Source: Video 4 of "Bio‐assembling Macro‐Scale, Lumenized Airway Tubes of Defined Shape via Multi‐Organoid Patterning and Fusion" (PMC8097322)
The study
The authors grow organoids (hollow, fluid-filled epithelial cysts) from adult mouse tracheal basal stem cells in Matrigel, free them on about day 12, place them close together or pattern them into multi-organoid aggregates (MOAs), and use live imaging to follow how neighbouring organoids and their inner contents behave.

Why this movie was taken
It is a close view of one small MOA, complementing a movie of a large one. Single panel: transmitted-light image in grey with nuclei labelled red (the dye or reporter is not stated). The paper describes time-lapse imaging on a spinning-disk confocal at 37 °C and 5% CO2; Matrigel-depleted floating culture is likely here but not stated for this file. The printed clock runs from 00:00:00 to 26:45:00, read as hours:minutes:seconds; 108 frames, so about 15 min apart. Scale bar 100 µm. Black arrows seen late in the movie are annotations, not structures. Whether frames are single planes or projections is not stated.

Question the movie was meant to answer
What happens to the organoids in a small cluster, their inner material and their immediate surroundings over about a day, and where do any changes occur?

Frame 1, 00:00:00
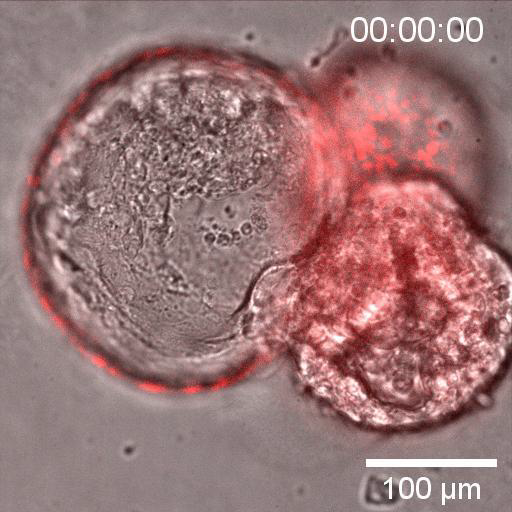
Three tracheal organoids have been brought into contact. Each began as basal stem cells that built a closed epithelial cyst; in Matrigel, such cysts normally keep basal cells on the outside and turn the apical surfaces of secretory and ciliated cells inward. Ion and water transport inflates the lumen, tight junctions seal it, and mucus and shed cells accumulate with no exit. Placing cysts together tests whether their epithelia merely adhere or remodel and join lumens, and what becomes of the trapped material.

The largest cyst, roughly 250 µm across, is well inflated: its labelled nuclei form a thin, broken line around the rim, consistent with a stretched, flattened wall. Granular material and small round bodies fill much of its interior; they carry little nuclear label, so they are probably shed or dying cells and mucus rather than healthy epithelium. The smaller neighbour looks denser and more folded, with either a thicker wall or a packed lumen. The third lies out of focus, so its lumen cannot be judged.

The large and dense organoids already press closely together, and a rounded bulge at their junction projects into the large cyst's outline. This could be local adhesion, early remodelling or simple overlap in depth. No open passage between lumens is evident, and the surrounding medium holds only sparse particles.

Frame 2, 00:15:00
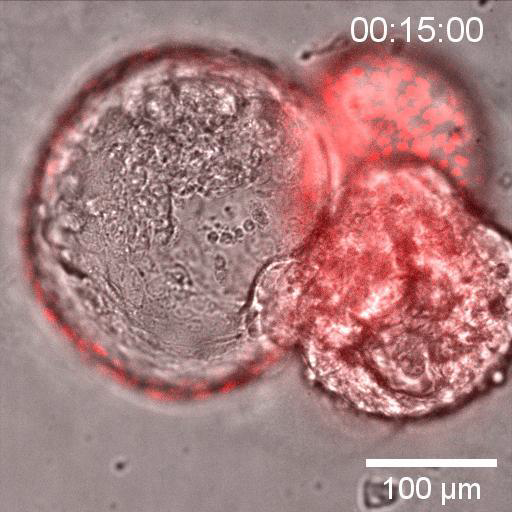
The cluster is still settling into contact rather than fusing. The dense organoid has shifted roughly 10 µm toward the third, sliding further across its edge, while the bulge at its junction with the large cyst persists almost unchanged. A shift this small and quick is probably passive settling or early adhesive tightening, since remodelling two epithelia into one usually takes hours.

The third organoid's closely spaced mosaic of labelled nuclei, only patchy at first, now stands out, which indicates a continuous, cell-rich epithelium seen face-on. So many nuclei could hardly have formed in 15 minutes. A shift of the cyst or focal plane explains part of it, but the brightest nuclear signal in the dense organoid also rises, by about a fifth across the cluster, so the nuclear label itself may still be building up. The third lumen remains unreadable.

Inside the large cyst, the short chain of round bodies and the granular mass keep nearly the same arrangement. That suggests the contents are held in viscous mucus or resting against the wall, with no strong ciliary stirring evident. The cyst stays inflated, with no sign of leakage, so its epithelial seal is probably intact.

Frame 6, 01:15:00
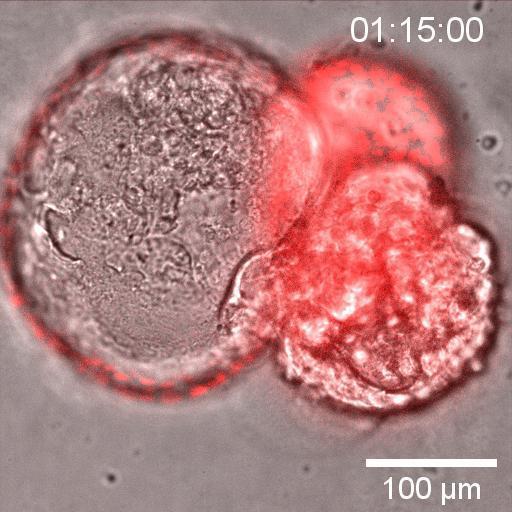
The three organoids remain adherent, and their epithelia still show no sign of opening into one another. The whole cluster drifts together by about 15 µm while the bulge keeps its place against the large cyst, so the contact holds under movement. That favours adhesion over chance overlap, though not yet fusion.

The dense organoid is the more active partner. A pocket near its free wall, probably part of its lumen, holds material that changes arrangement in every frame while the surrounding wall keeps its shape. Loose cells and mucus may be turning over there, stirred by cilia or by small wall contractions, although neither is resolved. Its outer lobe is also set off by a sharper notch, suggesting slow wall remodelling or rotation.

In the large cyst, the chain of round bodies persists through 01:00 and is lost by 01:15; it may have moved or left focus. The cyst stays inflated, so its seal is probably intact.

The brightest nuclear signal climbs smoothly, by about a quarter since 00:15. So steady a rise is more likely label still accumulating in the nuclei than new cells, while changing focus makes individual nuclei come and go on top of it.

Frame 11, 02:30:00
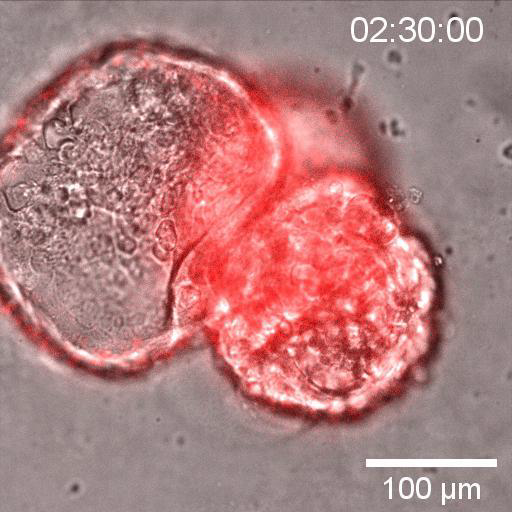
The cluster is compacting: three adherent cysts are exchanging free surface for shared contact. After little movement until 01:45, the group shifts as a unit by 02:00. The third organoid then loses exposed area as it tucks behind its partners, while the labelled zone along the large cyst's contact side broadens. Adhesion, probably cadherin-based with actomyosin tension, could drive this, although rolling of the group would look similar.

At the bulge, the dense organoid's border lengthens into a smoother, straighter interface, but it remains a continuous partition, so there is still no evidence that the lumens have joined. The dense organoid's notch also becomes shallower as its outline rounds up.

The large cyst has begun to deflate. Its span across the long free side falls by about a tenth from 01:45, or nearly a fifth in area if the shrinkage is even, and it becomes less circular; part of its free edge lies outside the field, so the loss is approximate. Fluid is probably leaving, though a changed optical section contributes; no breach is visible. Coarse round bodies now appear in its lumen. Small bodies also collect outside the dense organoid's free edge, perhaps shed cells or drifting debris, as their release was not seen.

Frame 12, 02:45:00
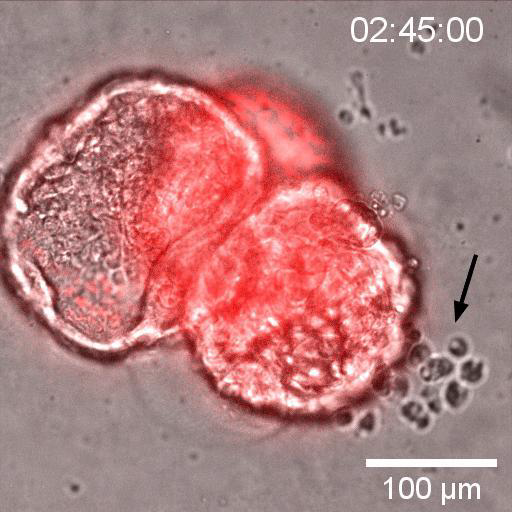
The dense organoid has probably expelled luminal contents. Within one 15-minute interval, about a dozen round bodies, each roughly 15 µm across, appear just outside its free wall where the medium was nearly empty. They spread from contact with the epithelium to about 50 µm away and carry little nuclear label, so they are probably dead or shed cells. Their continuity with the wall, next to the restless pocket whose contents have rearranged again, favours release over drifting debris, although no opening is resolved.

The large cyst shrinks much faster in the same interval: its profile loses roughly a fifth of its area, its rim looks thicker and a fold appears along its outer wall. This strengthens the case for real fluid loss, through an unseen leak or transient opening, although a changed focal plane contributes. The dense organoid keeps its size, so any fluid it received must have passed onward; a lumen connection is only a guess, since the partition between them persists.

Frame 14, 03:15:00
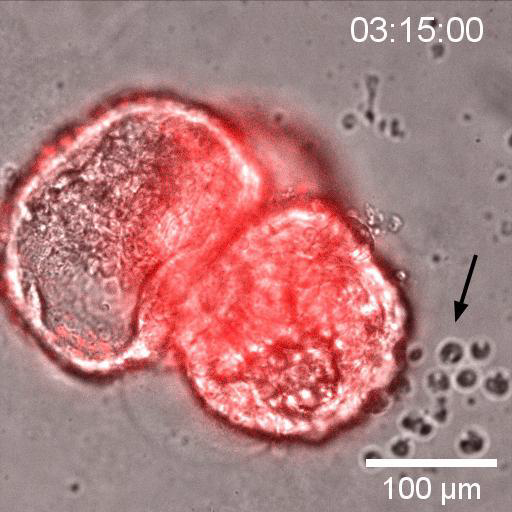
The outburst of round bodies was brief: they are now dispersing rather than being joined by a comparable second wave. The loose clump opens out by 03:00, then most bodies move only a few micrometres, though one drifts about 25 µm. They stay discrete and rounded, with little nuclear label, which fits shed or dying cells more than mucus. Part of the widening gap arises because the organoids drift away, and a few bodies still touch the wall. The dense organoid keeps its size and its pocket stays full and restless, so any release was partial, or the opening resealed. No opening is seen.

The large cyst's rapid shrinkage slows, and it becomes more bean-shaped as the dense organoid indents its contact side. A softer, less pressurised lumen would yield this way, though rotation could contribute. Its granular mass now sits above a clearer pocket, perhaps through settling or a focus change. The partition persists, so lumen fusion remains unproven. The third organoid blurs and dims, probably by leaving focus.

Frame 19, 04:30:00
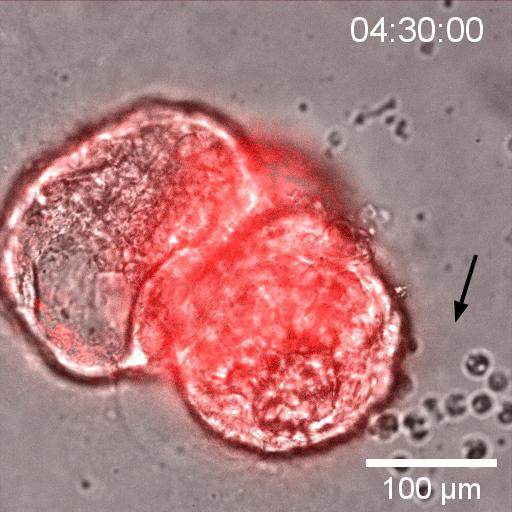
The cluster has entered a quieter phase of reshaping. The large cyst has nearly stopped shrinking: its outline now changes little, so its fluid balance has probably recovered or any leak has resealed. Its granular contents gradually draw away from the clearer pocket, and a band opens between them and the outer wall. The mass may be compacting as mucus, or the relaxed epithelium may be thickening; a shifted optical section could contribute.

The dense organoid becomes rounder and its free edge smoother, while its border presses deeper into the large cyst as a clean, continuous arc. A firmer organoid indenting a softened neighbour would do this, and the intact partition still argues against joined lumens. Its pocket keeps churning but stays full.

No new outburst follows. The expelled bodies remain discrete and rearrange slowly as they and the cluster drift, so one touching the wall need not be newly released. The third organoid's nuclear signal returns by 03:30, supporting focus rather than cell loss.

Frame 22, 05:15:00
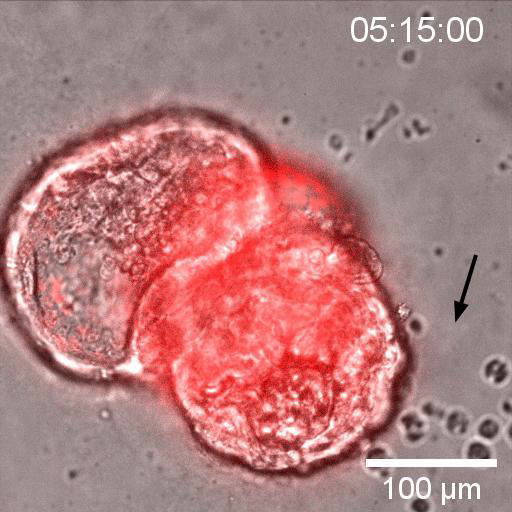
The cluster remains in its quiet phase: the epithelia stay joined and sealed while the inner material keeps moving. In the dense organoid, bright and dark bodies in the pocket change places in every frame, yet its curved boundary persists. That fits loose cells and mucus stirred by cilia or wall contractions, still unresolved. No new wave of bodies leaves; the earlier ones mostly drift apart, so continued turnover alone is not enough to cause expulsion.

In the large cyst, granules and patches of nuclear label now occupy part of the formerly clear pocket. This weakens my suggestion that the mass was steadily compacting; contents may be redistributing, or the near wall may have come into focus. Its size hardly changes, and the curved partition against the dense organoid remains continuous.

Where the dense and third organoids meet, a thin-walled, rounded blister about 25 µm across stands out by 05:00 and persists. It lies at the dense organoid's old notch, where a similar thin outline could be made out from 02:45, so it is a lasting outpocketing that now projects further rather than a new one. It could be a swelling, dying cell or a small epithelial bleb; its origin is unclear.

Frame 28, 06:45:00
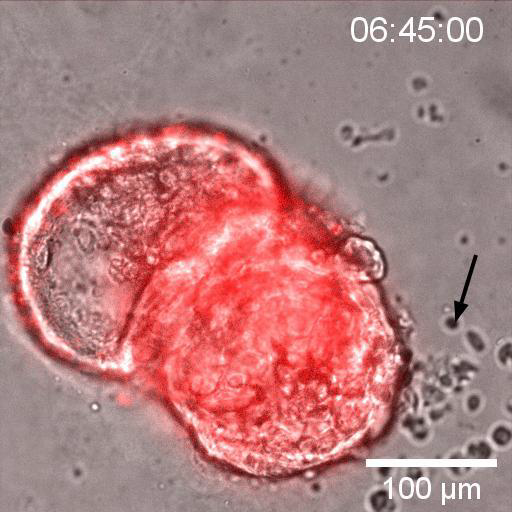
The dense organoid appears to expel material a second time, from the same part of its free wall. The space outside it holds only scattered bodies through 06:00. By 06:15 a loose plume of rounded, elongated and clumped bodies extends some 50 µm from the wall, and it then only spreads slightly. The repeat at one site strengthens the case for release over drifting debris and points to a weak or intermittently opening spot in the epithelium. The plume carries little nuclear label, so it is probably shed cells bound in mucus. No opening is resolved, and the organoid barely changes size, so the release was brief or partial.

Over the same interval the third organoid stops being a separate dome: its outer edge sinks by about 20 µm into the cleft, leaving a flatter, nucleus-filled band between its partners, studded with small bodies. It has probably deflated or been drawn in, though rolling out of the optical section would look similar. On the cleft's other side a labelled spot also appears beyond the old outline.

The large cyst shrinks only slightly. Its inner nuclear patches vanish whenever rim nuclei appear, so the 05:15 patches were more likely wall nuclei at another focal depth. The partition persists. The blister becomes a compact, refractile bud, perhaps a cell or cell group being extruded.

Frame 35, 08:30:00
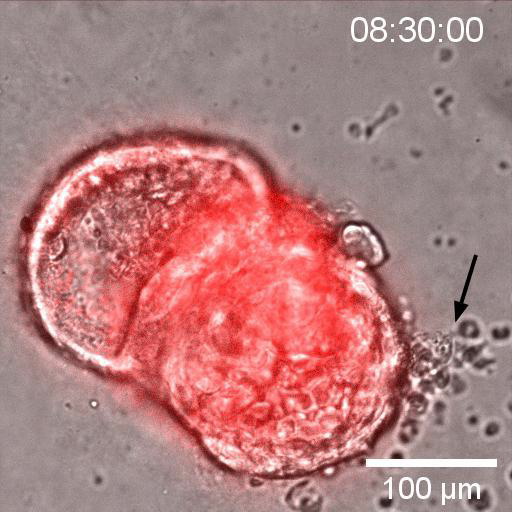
The dense organoid probably releases a third batch of material from the same stretch of free wall, this time in steps. By 07:15 a bright granular clump and a round body sit against the epithelium. By 07:30 a fine, stringy tuft reaches about 40 µm outward with a round cell at its tip, while the earlier plume lies further out. At 08:15 more rounded bodies fill the gap behind it, making a compact mass that stays attached, so mucus may be binding these bodies together. Fresh material entering between the wall and the older plume favours an intermittently opening weak spot, although drift could gather older debris there and no opening is resolved. The pocket inside remains full and its contents keep rearranging.

The large cyst is slowly shrinking again. Its outer wall draws nearly 10 µm toward the dense organoid, whose far edge hardly moves, and an oval body beside that wall travels with it. Slow fluid loss fits better than whole-cluster drift, though focus may contribute. The partition remains continuous, so passage through the dense organoid is still a guess. Nuclear specks return in the clear pocket as rim nuclei fade, again consistent with changed focal depth. The refractile bud remains attached, so extrusion is not complete.

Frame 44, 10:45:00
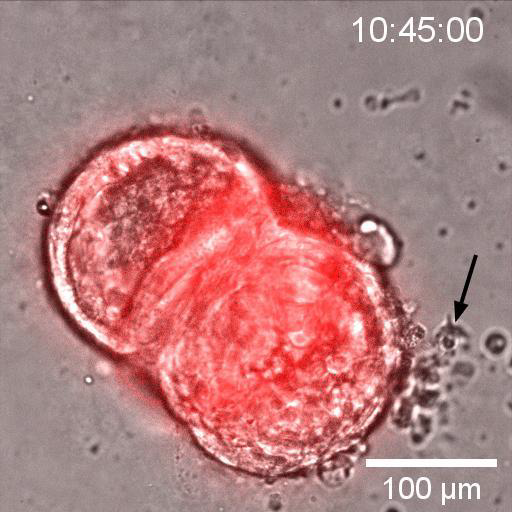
The large cyst is deflating gradually, and its epithelium is probably relaxing from a stretched sheet into a thicker wall. Its free edge draws inward by roughly 15 µm, mostly after 09:30, while the dense organoid's far edge moves much less. By 10:00 a distinct inner contour separates a broad wall from the lumen, and the oval body beside the wall is lost into this band. Cells that lose luminal stretch would become taller at nearly constant volume. A sheet of cells spreading over the cyst from a neighbour, which the authors' companion movie of neighbouring organoids shows over several hours, could add a layer too; a more equatorial focal plane could exaggerate either. The cleft on the side away from the bud also becomes shallower as labelled tissue fills it. The granular material is gathered into a smaller, darker mass, as expected if fluid leaves while mucus and shed cells stay behind.

This shrinkage brings no clear new burst: the third batch loosens by 09:30, then shifts along the dense organoid's wall in sticky clumps. Fluid loss therefore need not coincide with visible expulsion. The partition remains traceable though softer in focus, so joined lumens are still unproven. The refractile bud stays attached.

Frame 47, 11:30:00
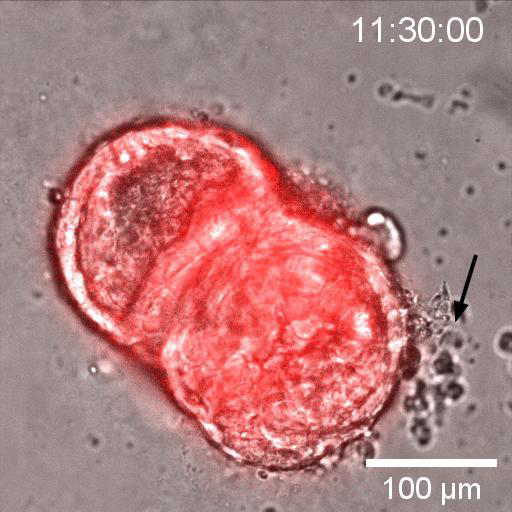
The material outside the dense organoid's free wall rearranges abruptly, perhaps with a small new release from the same stretch. The older clump barely changes through 11:15, when a spiky fragment lies just off the wall and a granular lump sits against it. By 11:30 the clump has moved outward, the fragment near the wall is gone, and a fine, spiked tuft continuous with the lump spans the gap to about 35 µm. The older fragment could simply have swung onto the sticky lump, and the loose bodies around the cluster also drift about 10 µm, so regrouping explains the change at least as well as a fourth discharge. The pocket's contents are also rearranged in that last step, but they have done so throughout, and no opening is resolved.

The large cyst keeps its broad wall and inner contour in every frame, so the thickening is unlikely to be passing focus flicker. Its free edge moves inward only about 5 µm, much of it shared with the cluster's drift, so deflation is slow at most. The lumen's contact-side border stays continuous and sharpens, still without a passage. The refractile bud remains attached.

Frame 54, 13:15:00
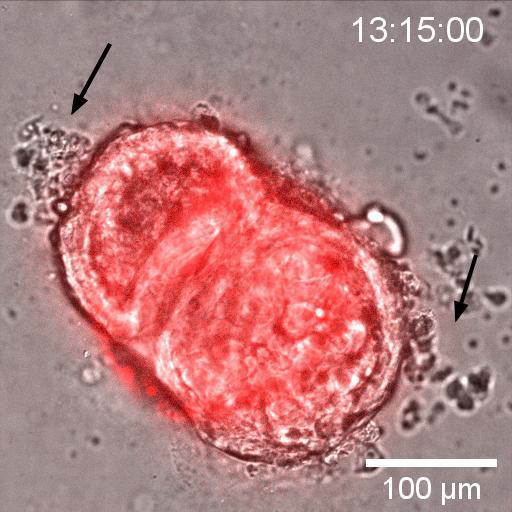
The large cyst now appears to vent its own contents directly through its outer wall, on the side facing away from the dense organoid. That side is nearly bare through 13:00. By 13:15 a granular clump with several round bodies, roughly 60 to 80 µm across, lies against the epithelium. In the same step the lumen's dark granular mass becomes smaller and the outer wall flattens slightly, which supports release over drifting debris, although focus contributes and no opening is resolved. The clump carries almost no nuclear label, so it is probably the mucus and dead cells held inside until now. Pressure or wall contraction may have forced a brief gap in the epithelium; since the cyst does not collapse, the gap probably resealed or only part of the contents left. This weakens my guess that the large cyst emptied through its neighbour, and the partition between them persists.

The dense organoid's ragged tuft stays attached through 12:00. By 12:15 part has drifted free, while sticky remnants gather along the wall without a clear new burst. On the cleft's side away from the bud, a row of separate nuclei is now visible in a band bridging both organoids, as a spreading cell sheet would appear, though focus made it readable. The refractile bud remains attached.

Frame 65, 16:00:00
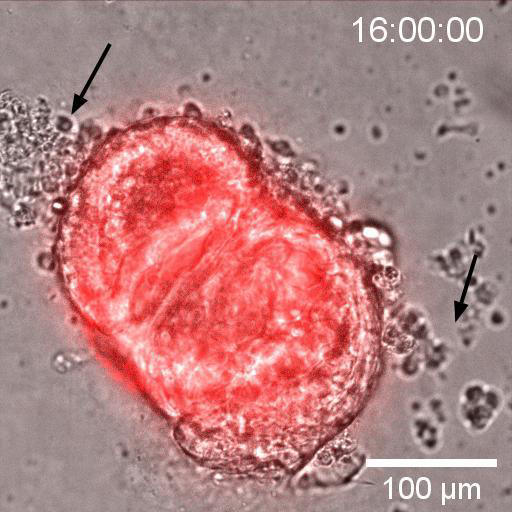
The large cyst's release finishes quickly and is not repeated: by 13:45 the granular clump outside its outer wall has grown to at least 80 µm, then stays almost unchanged. The cyst itself keeps its size, so the gap probably resealed, or the thick wall now resists further collapse. Its remaining granular mass is smaller and more blurred into the surrounding labelled tissue, which fits partial emptying, though focus contributes. The clump holds together, as mucus-bound cells would.

The dense organoid shows no clear new burst. Its debris consolidates instead: loose bodies near it round up into a compact cluster about 30 µm across, by mucus binding or adhesion between surviving cells. The organoid's free wall draws in about 15 µm and its cavity becomes less distinct, suggesting slow contraction or fluid loss, though focus contributes. A thin-walled, cell-containing flap grows at its lower edge after 15:00.

The curved partition straightens into parallel bands, as expected if pressures equalise; an opening remains unproven. Round bodies increasingly stud the outer walls and cleft, perhaps shed cells sticking there. The refractile bud flattens but stays attached.

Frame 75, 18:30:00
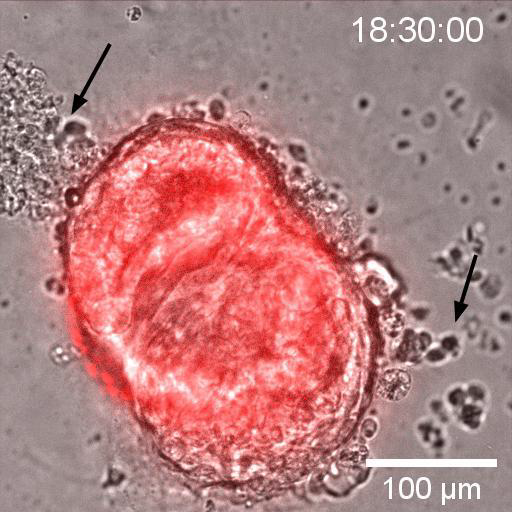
The aggregate is rounding up into one compact body, and no comparable new burst appears. After little change through 16:45, the dense organoid's lower outline smooths, while the large cyst's outer side draws in by under 10 µm. Adhesion and cortical tension would drive this, although slight rotation would also help. The thin-walled flap at the dense organoid's lower edge does not disappear: it swells into a clear blister that holds round bodies. The free walls show clearer parallel contours, which fits a thick, several-cell-deep or folded epithelium, a layer of cells spread over the surface, or a shifted focus. The partition changes from straight bands to curved ones, so the pressure balance I inferred may have been temporary; no passage is seen.

Outside, the expelled material is sorting itself. A granular clump against the dense organoid becomes a smooth sphere about 25 µm across by 18:30, and its dark neighbours contract into tight groups. Mucus binding or adhesion among live cells could do this. The large cyst's clump stays cohesive but stands slightly further from the wall. The refractile bud now looks like a cap enclosing a granular body, still attached, suggesting a fluid-swollen blister around a cell.

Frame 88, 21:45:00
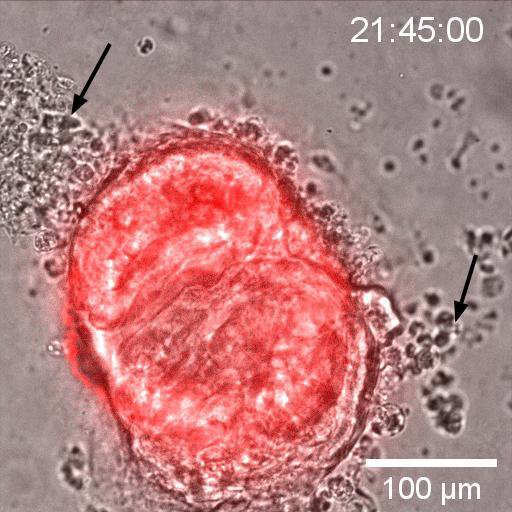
The aggregate stays joined and sealed while its surroundings keep filling with cellular debris. Beside the dense organoid, a compact clump opens between 20:00 and 20:45 into about a dozen round bodies, with pale, stringy material linking them to the wall. This could be another small release from the familiar weak stretch, but a small group of loose bodies also moves in from nearby, so loosening and joining may explain most of it. Mucus probably holds them together.

The smooth sphere turns ragged by 19:30 and bears small tags. That weakens my idea of live cells compacting and fits degrading, mucus-bound cells better.

On the opposite side, round bodies gradually fill the gap between the large cyst and its clump; slow extra shedding or the pair drifting together would look alike.

The organoids keep their thick walls, and the labelled profile of the aggregate grows by about 6 percent, so the earlier shrinkage has stopped. Slight re-inflation, flattening or turning in the optical section could do this. The cluster drifts roughly 20 µm and turns slightly, which probably explains part of the sharper, rearranged partition contours. No passage is seen. The refractile bud stays attached, so its extrusion remains incomplete.

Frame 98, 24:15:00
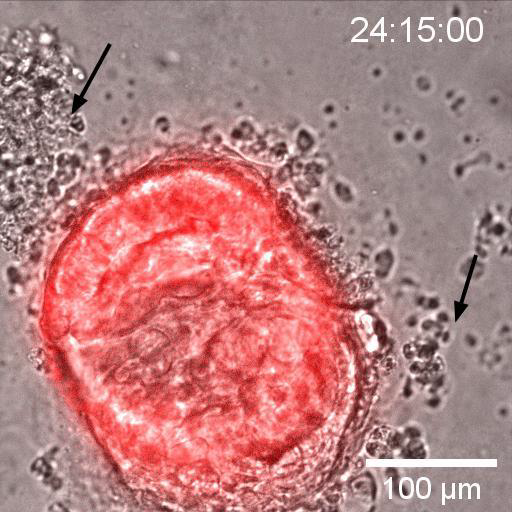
The expelled material is now mostly coming loose and regrouping, with no convincing new release. The dense organoid's clump tightens while still touching the wall at 22:15 to 22:30. By 23:00 it has separated, leaving a gap of about 20 µm, while its bodies stay bunched; mucus probably still binds them to each other better than to the epithelium. A neighbouring dark group meets the ragged former sphere by 23:30, so sticky debris can enlarge a clump without fresh shedding.

The refractile bud changes most clearly: its thin-walled blister is still wide at 22:45, is collapsing at 23:00, and by 23:15 is a smaller, bright core with a dark cap. Fluid loss or shrinkage of a dying cell would do this, although tilt may contribute. It remains attached.

The cluster drifts about 20 µm, and its outer cleft flattens as rounding continues. The partition's bud-side half becomes hard to trace among new folds; early lumen joining is possible, but altered focus fits equally well.

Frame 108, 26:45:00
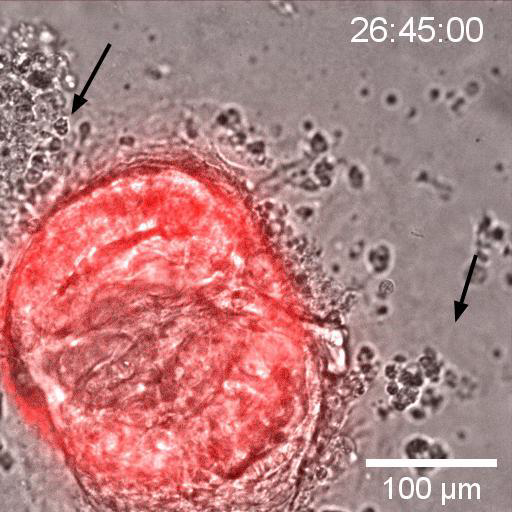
The aggregate keeps its thick walls while it moves about 25 µm toward the side of the large cyst's expelled clump and away from the dense organoid's debris; its lower margin leaves the field, so its full size can no longer be judged. This displacement tests what is really attached. The refractile bud's bright core travels with the epithelium, but its dark cap separates by 26:00 and is left behind, so part of this probably dying cell group has now been shed. Near the large cyst's wall, strands stretch tens of micrometres to loose bodies. Mucus is the likely tether, although drawn-out cell material would look the same.

No new burst appears. A second clump swings close to the dense organoid's debris by 25:45, then drifts off, so contact alone does not always bind these bodies. The large cyst's clump stays in place and looks coarser, with round bodies more distinct, perhaps through focus.

Inside, the weakly labelled zone beside the partition widens, with folds still crossing it. A cavity may be opening there or the optical section may have shifted, but the movie ends without a clear passage between lumens; release through the outer walls remains the better-supported change.

